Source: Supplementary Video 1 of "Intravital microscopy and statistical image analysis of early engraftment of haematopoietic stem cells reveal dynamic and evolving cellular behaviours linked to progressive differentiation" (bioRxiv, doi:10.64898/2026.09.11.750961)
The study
The authors inject purified blood stem cells or progenitors into lethally irradiated mice, film them in the bone marrow of the skull (calvarium) of living, anaesthetised recipients over the following days, and track them in relation to niche cells.

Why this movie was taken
It is an example of the day 2 recordings. The donor cells are haematopoietic stem cells from mT/mG mice, carrying membrane tdTomato, imaged 2 days after transplant (the cells seen may be the injected cells or their progeny). The recipient is a nestin-GFP mouse. Red/magenta: transplanted cells. Green: nestin-GFP stromal cells. Grey: bone collagen (second harmonic signal). Blue: Cy5-dextran, injected to show blood vessels. Purple: autofluorescence, which increases because of bleaching correction. Single panel, probably a maximum projection of a 3D stack (12-14 slices, 3-5 µm apart). One stack every 3 min for 330 min; clock printed. No scale bar; the paper gives the field as about 283 µm wide.

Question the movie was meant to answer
How do the transplanted cells behave over several hours, in shape and position, within the marrow?

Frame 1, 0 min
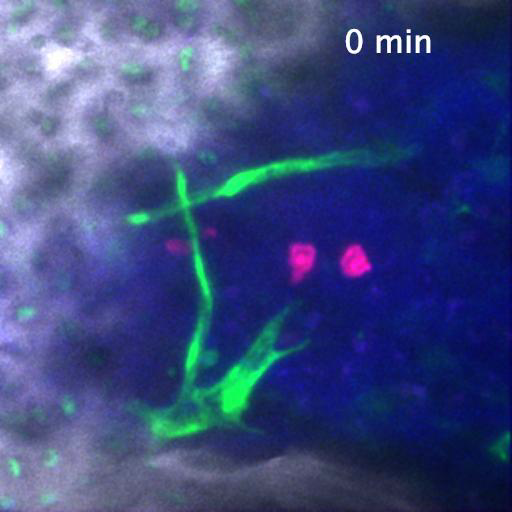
Donor blood stem cells, or their first progeny, have been in this skull marrow for two days, in a cavity bordered by collagen-rich bone. Lethal irradiation has destroyed most host blood-forming cells, so the few donors must survive, find support and rebuild the tissue. In healthy marrow, nestin-GFP stromal cells lie mainly along vessels and supply retention and maintenance signals such as CXCL12 and stem cell factor, and stem cells there are often described as fairly stationary. The recording asks whether newly arrived cells settle beside such partners or keep moving and changing shape.

Two tdTomato-positive donor cells, each about 15 µm across, sit roughly 30 µm apart in the marrow space. Neither visibly touches a nestin-GFP cell, although one points a tapered extension toward a stromal process about 12 µm away. That tail could be a trailing uropod or an exploratory protrusion; the other cell is rounder with a small bump. Two fainter donor signals flank a long stromal process, perhaps cells at the edge of the imaged depth, or fragments; overlap in a projection would not prove contact. Dextran fills the marrow without sharp vessel outlines, probably because irradiated sinusoids leak. One frame cannot show whether these cells are migrating.

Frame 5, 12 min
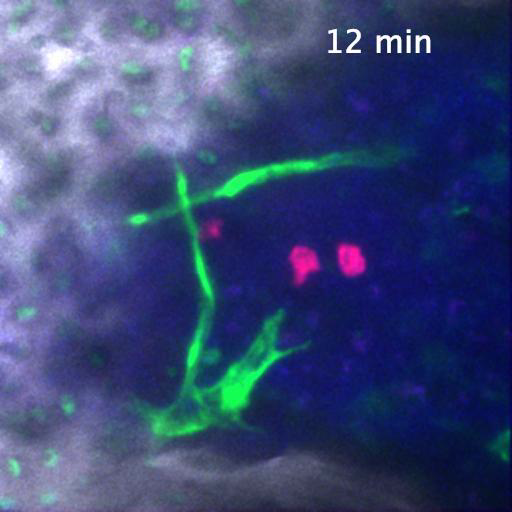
Two kinds of donor-cell behaviour now appear: probing in place and actual translocation. The two bright cells keep remodelling their surfaces while their bodies shift by only about 3 µm. The rounder one pushes out a pointed protrusion by 6 min, withdraws it by 9 min and then lengthens slightly. Its neighbour keeps its tail throughout but grows new side bumps, so the tail is not simply the rear of a fast-migrating cell. Turnover within minutes fits cortical actomyosin at work, probably sampling matrix and local cues. The tail has made no visible contact with the stromal process, whose dim tip now looks shorter, through retraction or a small depth shift.

The faint signals beside the long stromal process merge onto one side by 6 min. I now think they were probably one cell passing across the process, roughly 20 µm at about 3 µm/min, rather than two cells or fragments. The projection cannot show whether it touched the process.

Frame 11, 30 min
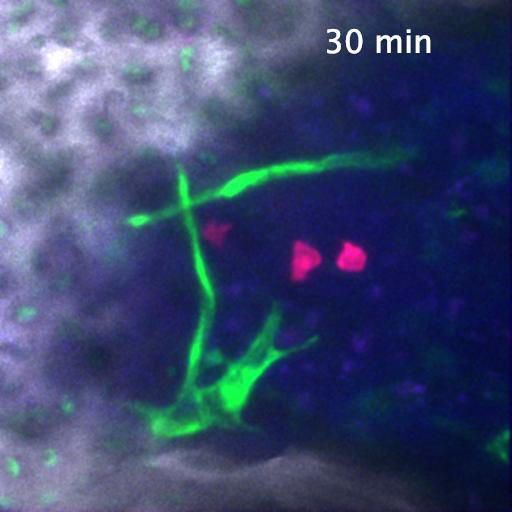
All three donor cells are now reshaping with little net travel, so motility at this stage looks intermittent. The tailed cell draws its tail into the body between 18 and 24 min, becoming a flat-based dome, then pushes an extension out on the same side again by 30 min. That rebuilding suggests a stable internal polarity, or a local adhesion or gap it keeps returning to. Its neighbour forms and loses blunt corners within one or two 3-min steps. The gap between them narrows from about 10 to 4 µm at 24 min and reopens by 30 min, because both bodies lean 2-4 µm toward each other and then return; they show no contact or lasting attraction.

The faint cell, which seemed to cross the stromal process earlier, has stopped beside it, shifting only about 3 µm in 18 min while sprouting short arms. It may be held by adhesion or stromal signals, or simply pausing. The stromal framework is nearly static; one fine tip reaches about 4 µm further, through growth or a slight depth shift.

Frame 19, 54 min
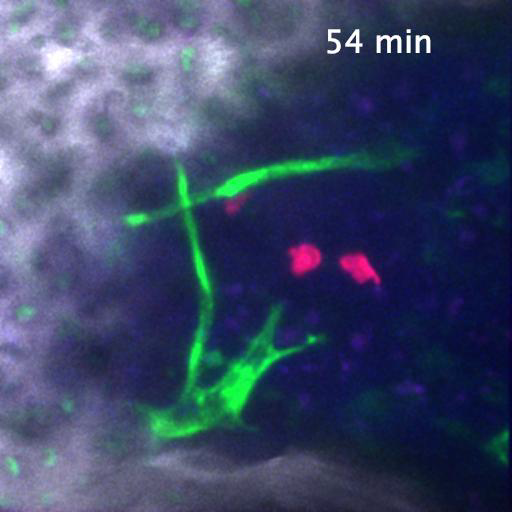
The faint donor cell has started travelling again, so the stop beside the long stromal process was a pause, not anchoring. From about 33 min it moves roughly 20 µm at near 1 µm/min, slower than its apparent earlier crossing, and reaches the thick body of the other nestin-GFP process. There its visible area shrinks, probably because it slips under that cell or leaves the imaged depth. A stromal signal such as CXCL12 might guide it, but so might a path along matrix or vessel; contact remains unproven.

The two bright cells reorganise their polarity. The tailed cell stretches its tail at 45 min, then loses it by 51 min and bulges elsewhere, so the stable polarity I proposed looks temporary. Its neighbour does the reverse: after rounding up, it elongates and shifts about 7 µm in the direction of a new thin extension pointing away from its partner. That fits a leading protrusion better than a trailing uropod. The cells stay apart.

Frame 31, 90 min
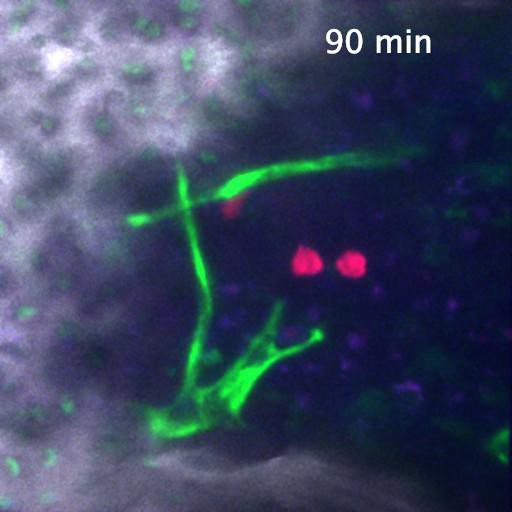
The donor cells are now holding their ground, and the one that had started to move gives up its polarity, though not in one step. The right-hand neighbour, last seen with a thin extension pointing away from its partner, shortens by 66 min, stretches the same way once more at 69 min with two small corners at its tip, and is nearly round from about 75 min. Its body drifts back roughly 4 µm, so the leading protrusion I proposed did not pull it onward; it was probably another probe whose adhesion failed or was released. Rounding fits a resting, low-polarity state. Preparation for division is possible, but no division appears.

The formerly tailed cell stays active in place, peaking and sprouting corners around 72 to 84 min before settling into a dome. The two cells remain separate.

The faint cell stays beside the thick stromal body for all 36 min, changing shape, its longest halt yet. Adhesion or local retention signals could hold it, though overlap still does not prove contact. One stromal tip reaches about 6 µm further by 81 min, draws most of that back by 90 min and thickens into a knob, through remodelling or a slight depth shift.

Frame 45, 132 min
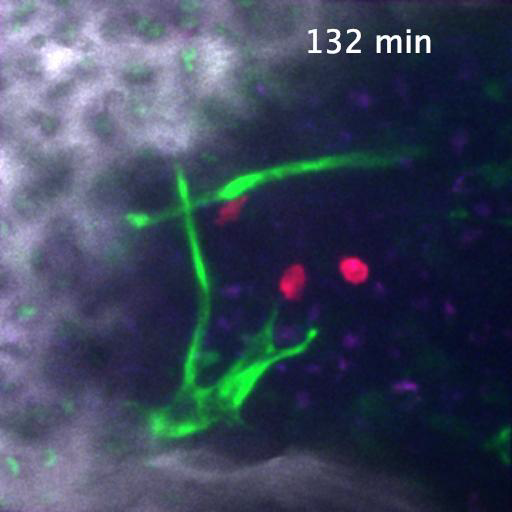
The formerly tailed donor cell has switched from probing in place to translocation, in a short burst. Between 96 and 108 min its body moves about 10 µm, near 1 µm/min. At 99 to 102 min a broad, dim front spreads ahead of the bright body, which then becomes two-lobed with a waist. The lobes rejoin into one elongated cell, so this looks like squeezing through a gap or body contraction behind a new front, not division. Its dimmer signal suggests that it also changed depth or spread.

The burst carries it toward the fine stromal process: the gap falls from about 16 to 6 µm by 108 min and to about 4 µm at 117 min, then reopens to about 8 µm while the body creeps only a few micrometres further. Attraction by stromal cues is possible, but a path of least resistance would look the same, and the close approach is neither a visible contact nor a lasting one. The process itself is slightly shorter, and the other tip's knob has thinned again.

The near-round neighbour barely moves, so the pair separates because only one cell migrates. The faint cell remains beside the stromal body, now stretching an arm away from it, which fits local retention with continued probing.

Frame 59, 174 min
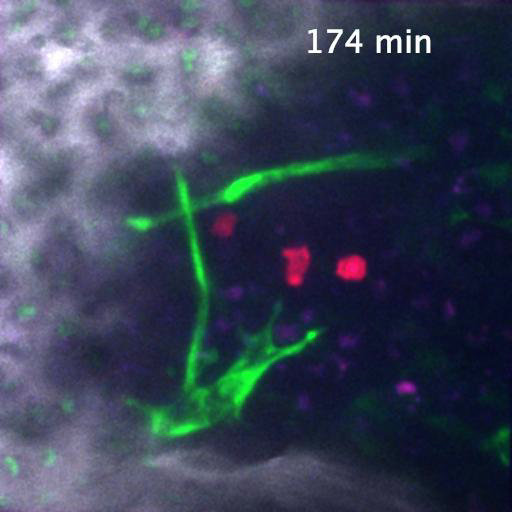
The donor cell held beside the thick stromal body has let go, so its roughly 70-minute stay was temporary and my local-retention reading is weakened. The arm it had stretched away became its direction of travel: the body follows about 12 µm by 153 min, near 0.5 µm/min, and ends rounder, with a dark gap between it and the nestin-GFP body.

The formerly tailed cell also reverses. It changes corners almost in place until 165 min, then moves about 8 µm away from the fine stromal process within 6 min, faster than 1 µm/min, with a broad, cornered front, a waist and a bright compact knob behind. That shape fits actin-driven spreading in front and myosin contraction in a uropod-like rear; the single continuous body argues against completed division. Turning back without visible contact weakens the idea of steady attraction to that process.

The near-round neighbour stays put, flexing its outline. The stromal framework hardly moves, although the far end of the fine process dims, so the changing distances come from donor migration.

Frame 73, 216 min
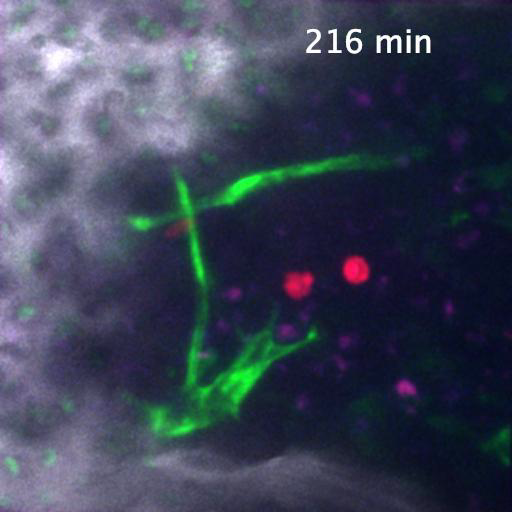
The faint donor cell, which had seemed to leave the thick stromal body, edges back toward it by 189 to 201 min, then makes its fastest run since the opening minutes. It covers about 27 µm in 15 min (near 2 µm/min), crosses the long stromal process and emerges dim and stretched on the other side. Its route roughly follows the thin nestin-GFP strand from that body, so stroma or an associated vessel or matrix might serve as a track. Contact is still unproven, and the dimming suggests it is moving deeper.

The formerly tailed cell reverses again, moving about 15 µm toward the fine stromal process between 180 and 195 min, then drawing back a few micrometres without visible contact. It travels with the former knob side leading, so the rear I proposed was not fixed; actomyosin polarity probably flips. It lengthens and turns lobed, then becomes compact, still one cell.

The near-round neighbour keeps forming and withdrawing small bumps, shifting only about 3 µm.

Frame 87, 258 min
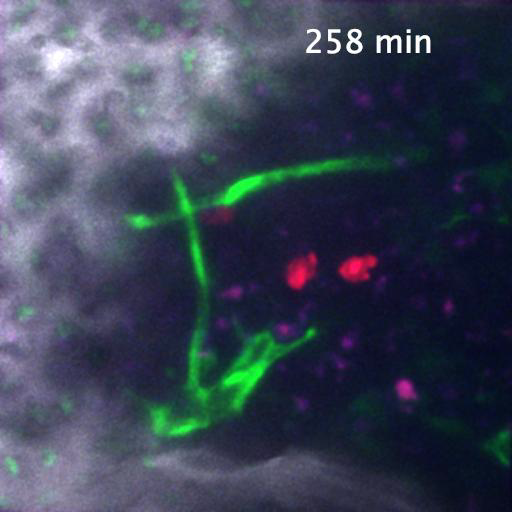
The faint donor cell turns around and retraces its route, so its last run was not a departure. Its dim body lies beyond the long stromal process until about 240 min, but from 219 min a small faint signal already reappears on the near side, between the process and the thick nestin-GFP body. That near-side signal grows as the far one shrinks, and at 255 min a single streak spans the process. By 258 min the cell lies wholly on the near side, about 30 µm back from its farthest point and next to the thick body. One cell stretched across the process explains this best, supporting my reading of the opening frames. Reusing the strand strengthens the idea of a preferred path, though the cue could be stroma, matrix or vessel.

The formerly tailed cell also reverses, moving about 12 µm away from the fine stromal process between 222 and 231 min. It arches over two foot-like ends, perhaps bending around an unlabelled obstacle, then elongates and drifts slightly back. The fine process shortens too, by about 8 µm between 216 and 243 min, through retraction or a local depth shift.

Its near-round neighbour ends its quiet phase by 252 min, extending two arms away from its partner. Its body hardly moves, so this is still probing, probably by actin-driven protrusion.

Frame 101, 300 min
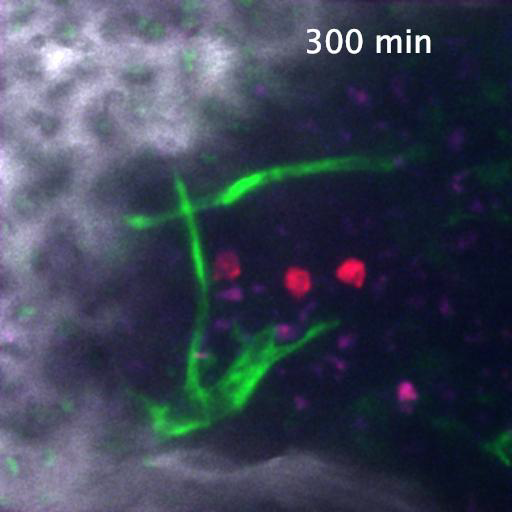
The faint donor cell has left the thick stromal body again, this time by a new route: it runs alongside the long stromal process instead of crossing it. It covers about 27 µm from 258 to 294 min, near 0.75 µm/min, with a rest as a rounded cell around 273 min. A thin extension reaches ahead before the body follows, fitting an actin-led front, then the cell becomes triangular and rounds up. It brightens, probably by coming shallower. The new course weakens the idea of one preferred path and shows that it visits the stromal body repeatedly rather than staying.

The formerly tailed cell is nearly pinched in two at 264 min but rejoins within one or two steps, so this was extreme deformation, not division. It then moves about 7 µm back toward the branched stromal cell and becomes round. The fine process it had approached earlier stays short; it is the other, knob-tipped branch that lengthens, by about 10 µm, mostly after 276 min. That is too much to call the stroma static. The neighbouring bone pattern hardly changes, which favours real growth over a shift of the whole tissue, though a local depth change could still explain it. The cell shows no visible contact with either branch.

The right-hand neighbour withdraws its arms by 273 min, its body shifting only about 4 µm: another failed probe.

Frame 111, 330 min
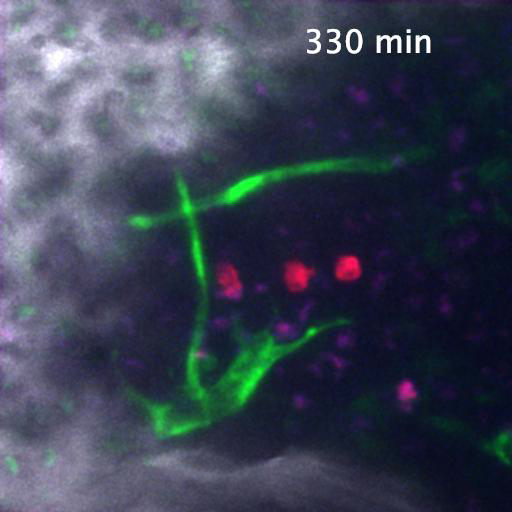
The faint donor cell keeps going away from the thick nestin-GFP body, so this last move continues its run alongside the long process. Between 300 and 318 min its body stays nearly in place as a rounded cell. A short extension reaches an autofluorescent body lying just ahead at 312 min and is withdrawn by 315 min. By 321 min a longer one overlaps the same body, and the donor cell follows, its body shifting about 8 µm by 330 min. Protrusion first, body second again fits actin-led crawling, and the first attempt shows that not every probe is used. The autofluorescent body may be a host macrophage, but overlap in projection does not prove contact.

The formerly tailed cell lengthens, then grows a small bump toward its neighbour, still about 11 µm short of it; the neighbour peaks and rounds within single steps. Both bodies shift only about 3 µm. The knob-tipped stromal branch extends another 6 µm or so and thins, favouring real remodelling, though a local depth change remains possible.

After 330 min the bright pair is again about 30 µm apart, with no division seen. The two bright cells are active yet locally confined, and the faint cell ranges further while still revisiting the same neighbourhood; what confines them remains unknown.

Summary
After irradiation empties the marrow, a few transplanted stem cells or their progeny must find support before they can rebuild the blood. Three tdTomato-positive donor cells kept moving or changing shape throughout 330 min. They remodelled their surfaces within 3-6 min, probably through actin protrusion and myosin contraction, but travelled only intermittently. The two bright cells mostly probed in place. The formerly tailed one also made short moves with reversals (96-108, 165-171, 180-195 and 222-231 min), came within about 4 µm of a stromal process at 117 min without staying, and nearly pinched in two at 264 min before rejoining. The faint cell ranged further. It paused beside a thick nestin-GFP body from about 54 min for roughly 70 min, had left by 153 min, ran 27 µm across a stromal process at 201-216 min, stretched back over it and returned by 258 min, then moved alongside the long stromal process and continued the same way to the end. I saw no division and no proven donor-stroma contact.

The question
The movie answers partly. Donor cells at this stage are dynamic, continually changing shape, and move in bursts with pauses and reversals. Tails, thin extensions, cornered and round forms succeed each other in the same cell. Comparing 0 with 330 min, the bright cells end only about 9 and 5 µm from their starts and about 30 µm apart; the faint cell ends roughly 30 µm away. Active but locally confined fits the bright pair, with the faint cell a clear exception in range. In human-to-mouse transplants, stem cells were still moving early and became less motile by day 4, and cells that had stopped stayed rounded (PMC4649139); here the bright cells barely travel yet keep reshaping, which may be an intermediate state. Three cells in one mouse cannot establish typical behaviour. The projection hides movement in depth and contact, and the dextran signal, never sharply outlining vessels, falls by about 60% over the movie, so vessels cannot be tested as a guide.

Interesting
1. Two branches of the same nestin-GFP complex change at different times. The one nearest the formerly tailed cell keeps its length for about 200 min, then loses some 12 µm by 243 min. Its knob-tipped neighbour gains about 13 µm by 81 min, gives back 5, then gains about 15 µm from 276 to 330 min. Stroma may remodel after irradiation. Moderate confidence: the bone pattern hardly changes, which argues against a shift of the whole tissue, but local depth changes remain possible; test with deeper stacks and unirradiated controls.

2. The faint cell revisits one stromal body and uses a route along its strand in both directions. A local cue or physical track might bias its wandering. Low confidence, since it later left by another route; test by comparing many tracks with randomised stromal positions, labelling vessels and matrix, and blocking CXCR4.

3. One autofluorescent body, distant from the donor cells, is elongated until about 130 min, compact from about 147 min, and brightens five- to six-fold in the donor channel over the movie, when most others gain at most about 2.5-fold. It could be a host macrophage rounding up or taking up debris, perhaps tdTomato-bearing. Low confidence, because bleaching correction inflates this signal; test with raw intensities, spectral imaging and a macrophage reporter.

